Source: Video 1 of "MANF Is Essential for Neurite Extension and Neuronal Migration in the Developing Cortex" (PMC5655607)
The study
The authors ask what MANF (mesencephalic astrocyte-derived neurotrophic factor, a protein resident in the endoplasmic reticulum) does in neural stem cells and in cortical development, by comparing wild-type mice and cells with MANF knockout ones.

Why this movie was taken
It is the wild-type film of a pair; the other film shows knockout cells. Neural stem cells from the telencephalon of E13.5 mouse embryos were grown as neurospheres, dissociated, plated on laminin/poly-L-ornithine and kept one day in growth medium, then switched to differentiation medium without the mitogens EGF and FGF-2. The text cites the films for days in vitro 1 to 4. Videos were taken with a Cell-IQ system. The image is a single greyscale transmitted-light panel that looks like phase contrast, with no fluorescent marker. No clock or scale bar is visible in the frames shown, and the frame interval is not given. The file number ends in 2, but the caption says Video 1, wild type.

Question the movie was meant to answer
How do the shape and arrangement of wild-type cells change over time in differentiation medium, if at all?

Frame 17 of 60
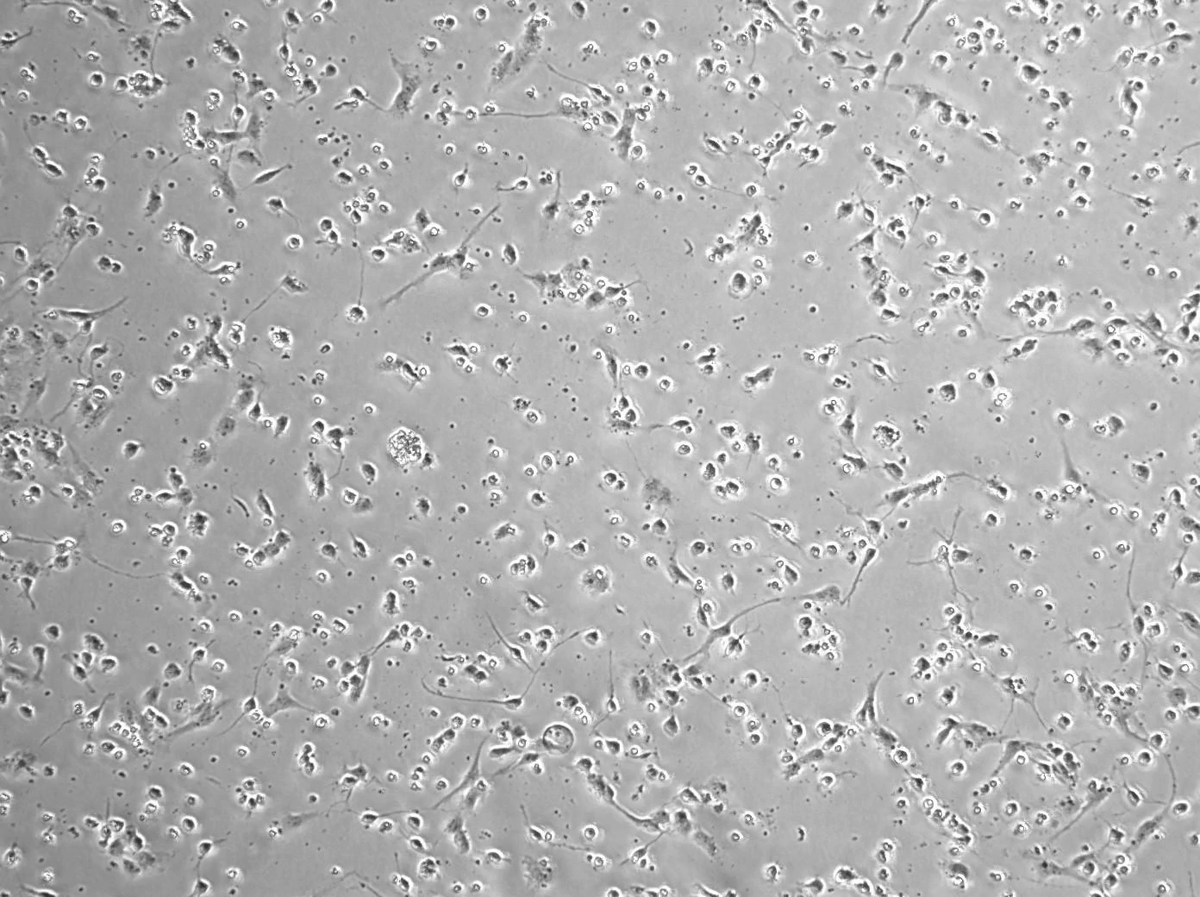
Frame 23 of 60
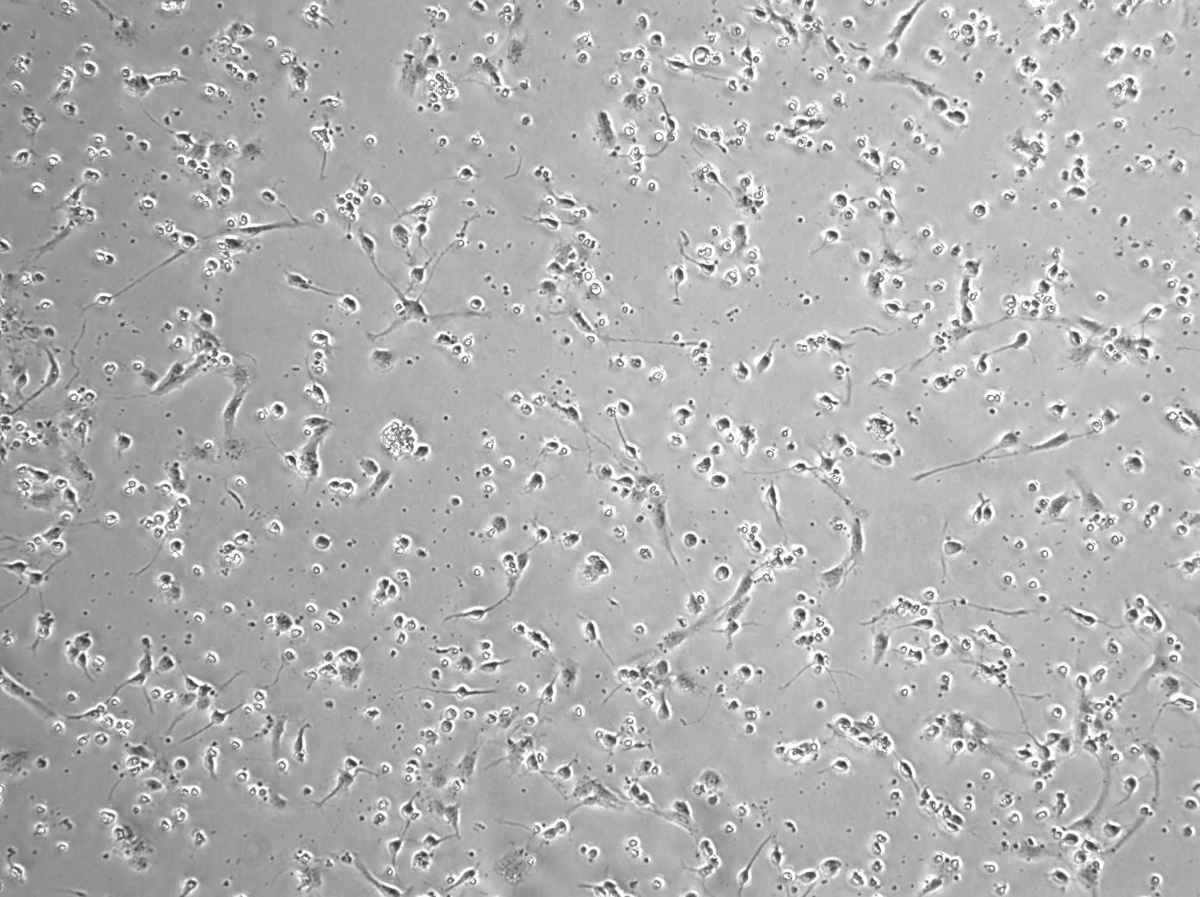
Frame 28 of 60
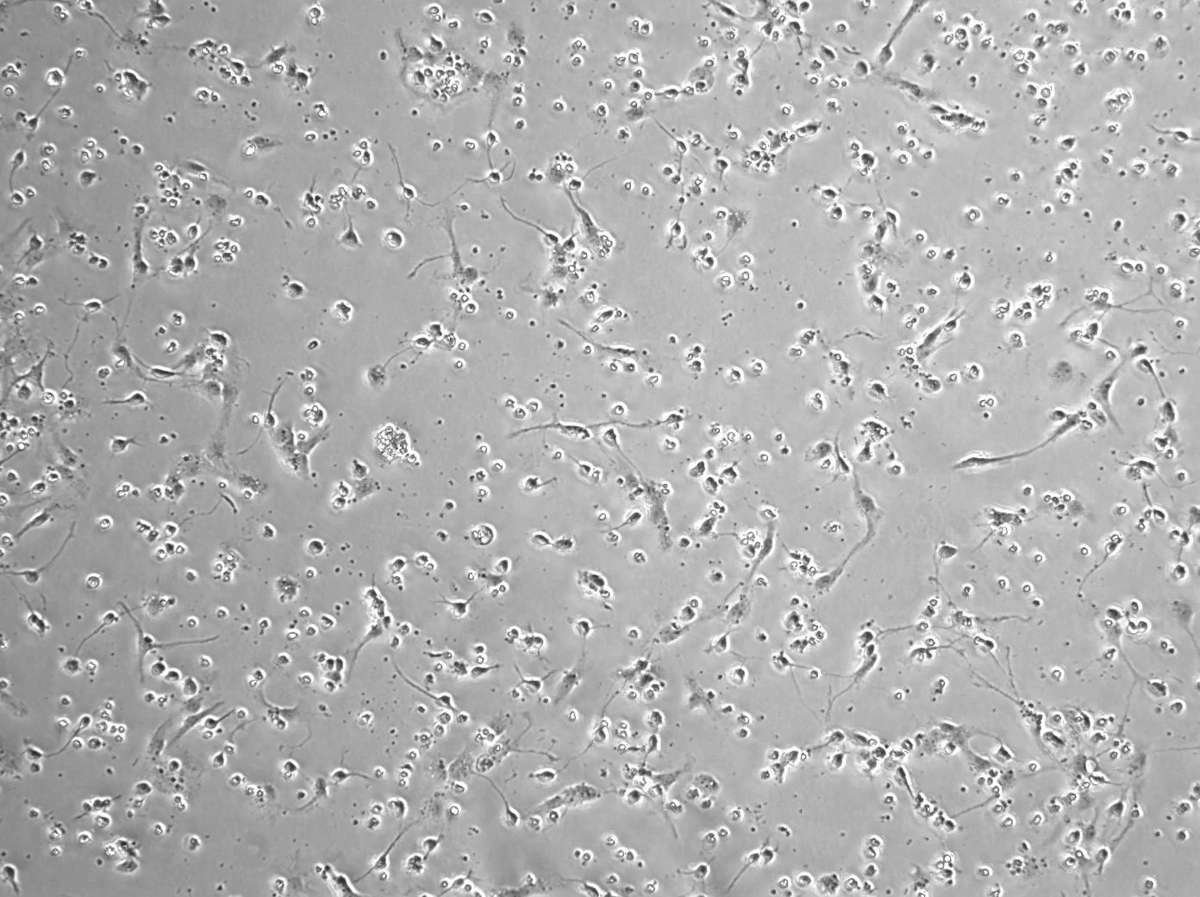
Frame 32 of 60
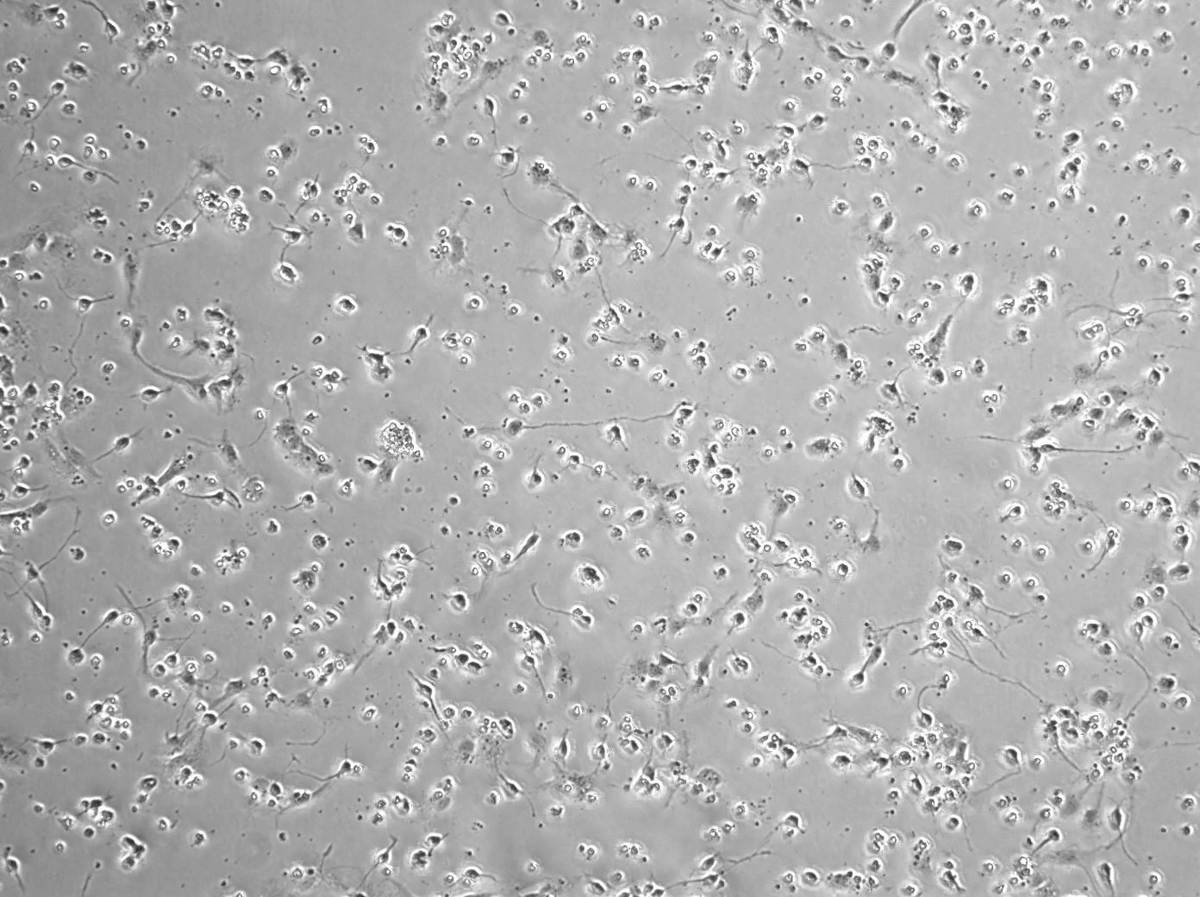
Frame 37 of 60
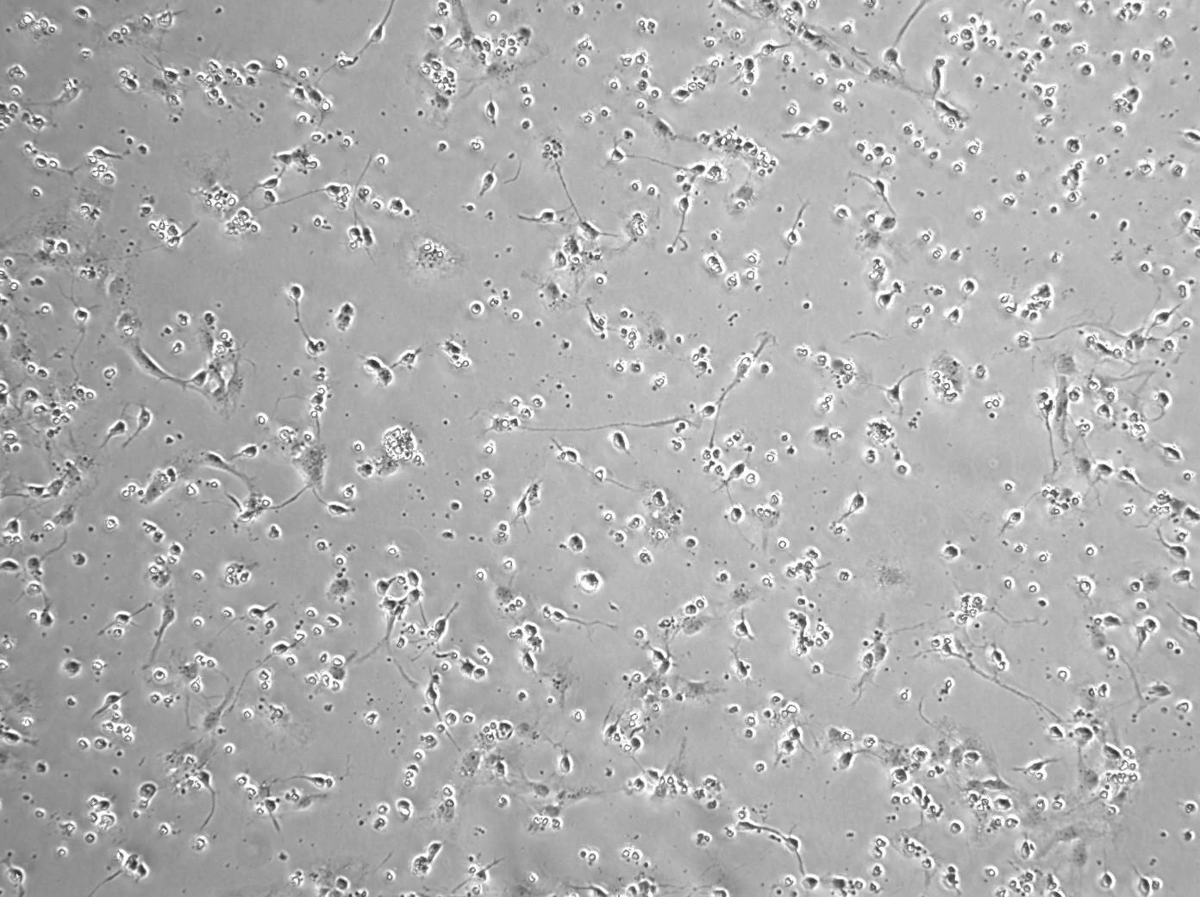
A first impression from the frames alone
A long-immobile compact cell later polarises and starts to migrate. A compact triangular cell keeps the same place relative to the granular clump from about frame 17 to frame 31. Around frames 28-33 it shows short processes, becomes a spindle or teardrop, and then moves away. The notes largely read the immobile compact cells as arrested or dying, and report one polarised cell becoming round (frames 53-54). This is probably the reverse transition after a long pause. It suggests that at least phase-dark, non-refractile compact cells can be viable and waiting, so unsynchronised onset of polarity could explain part of the mixed population. Withdrawal of mitogens need not trigger differentiation in every cell at once.

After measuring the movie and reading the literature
Parked young brain cells sometimes stretch out later
In a dish of wild-type mouse neural stem cells told to mature, one small cell stayed on one spot for half the film while putting out and withdrawing short feelers, then stretched out and shifted two to three body lengths; 4 of 25 similar parked cells examined, two of them clearly, did much the same.

What cannot be tested comes first: the film has no clock, no cell marker, no viability dye and no cell-cycle reporter. It can show where a body is and what shape it has, not why.

The first reader's cell is real. After stage jitter is removed, one small dark cell lies in a clearing in the left of the field. It is there from frame 1 and stays within 7 px of one spot through frame 29. It is not inert: it lengthens briefly in frames 1-9 and short processes come and go, several at once in frames 25-29. Frame 30 shows a spindle 9 px off, frame 31 a body back at the site, frames 32-34 a cell with a long trailing and a leading process. By frame 36 it is 31 px away, beside a neighbour from which it can no longer be told safely.

The refutation offered was replacement by another cell. Frame 30 contains a second thin piece, which continues the spindle as its tail; otherwise one body occupies the site. Random arrivals at an empty site are about 1.2% per frame. I take it as one cell, with about 8% left for a swap.

To put a number on it I looked at the 25 most isolated wild-type parked sites that ended. Four changed late from compact to spindle or polar, two clearly. At least four others turned refractile where they lay. This is a selected set, judged by eye, not a rate for the culture. In the knockout film one of 16 viewed sites was a probable case, which allows no comparison.

These extra cells narrow the interpretation. The second clear cell starts bipolar, withdraws its process, stays mostly compact in frames 5-29, re-extends and moves. In three of the four, processes had appeared before. So 'waiting for a first process' is too strong; a reversible pause fits better. Compact dark cells can be alive, but need not be. Onset is unsynchronised, yet about half the cells were DCX-positive before mitogens were removed, so a mixed start explains it. Late exit from the cell cycle is untested. Contact as a trigger is weak: a neighbour is near in all four, but earlier contacts had no lasting effect.

The paper reports mean neurite length in fixed cells and no single-cell pauses in the text and figures I read. The nearest work describes the same sequence over hours, and fixed cortical cultures leave the compact stage at different times. Only the length of the pause is unusual, about 1.5 days if the film spans DIV1-4, which is an inference. The finding is sound but ordinary.

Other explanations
(1) Identity swap at frames 29-31. For: 9 px jump, wide frame spacing, a second thin piece in frame 30. Against: that piece continues the spindle, shapes are intermediate, 1.2% random arrival rate. About 8%; the missing test is a film with closer frames.
(2) Resumption after retraction rather than first polarisation. For: 3 of 4 cells, as above. Against for the target: early elongations gave no displacement and no long process like that of frame 32. About 60% within the favoured reading; raised from the first report.
(3) A neighbour's contact triggers the switch. For: in all 4 a cell or process is near at the switch. Against: earlier contacts without a lasting response in the target (frame 10), in (735,662) (process to a lower cell at frame 19) and in (361,238) (touched at frames 10 and 18). The field is crowded and no chance rate was measured. About 15% as a contributor; not sufficient alone.
(4) Dying or inert cell carried by another: about 2% for the target, which has its own processes; but true of many other sites.
(5) Drift or focus: excluded for position by the clump.

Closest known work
Nearest opened: PMC4389351 (passages), review. Same: round cells with filopodia and lamellipodia, minor processes that extend and retract, then one long process; multipolar to bipolar, then migration. Differs: several hours, hippocampal cultures or tissue. Left as new: only the length of the pause in neurosphere-derived cells, in film frames without a clock.
PMC11391768 (passages): fixed cortical neurons, stage 1 in 83% at 1 h, 64% at 3 h, 31% at 24 h. Same: unsynchronised leaving of the compact stage. Differs: no individual cells followed.
PMC6078350 (passages): phase-contrast single-cell tracking of dissociated E15 spinal progenitors, 96 h at 5 min; population shrinks without growth factors. Same method; passages read give division and death, not waiting time to polarity.
PMC7556871 (abstract in search only; not opened): stationary phases of migrating neuroblasts.

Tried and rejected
Tests that cannot be run on these files: viability dye, cell-cycle reporter, neuronal marker, waiting time in hours.
Results against the reading: at least 4 of 25 parked dark cells turned refractile in place, so dark contrast does not predict survival; 3 of 4 late polarisers had shown earlier processes; earlier contacts had no lasting effect; the process-activity measure did not separate the target (5.8, in the lower part of 39 sites, 3.1-16.1).
Selection: the 25 sites were chosen for isolation, a stay of at least 18 frames and an end by frame 52; 108 of 313 compact stationary spots in wild type lasted beyond frame 54 and are outside the count. Thus 4/25 is not a rate for all cells. Spot totals (313 wild type, 278 knockout) include remains, debris and clusters and are not cell counts.
Clump correlation tracking had low scores in some frames, replaced by registration. Target tracking after frame 36 rejected. Searches for waiting time after mitogen withdrawal gave no direct match; limited search. In my first report (735,662) was said to be compact from about frame 7; a check shows it compact from frame 5 and bipolar before that.

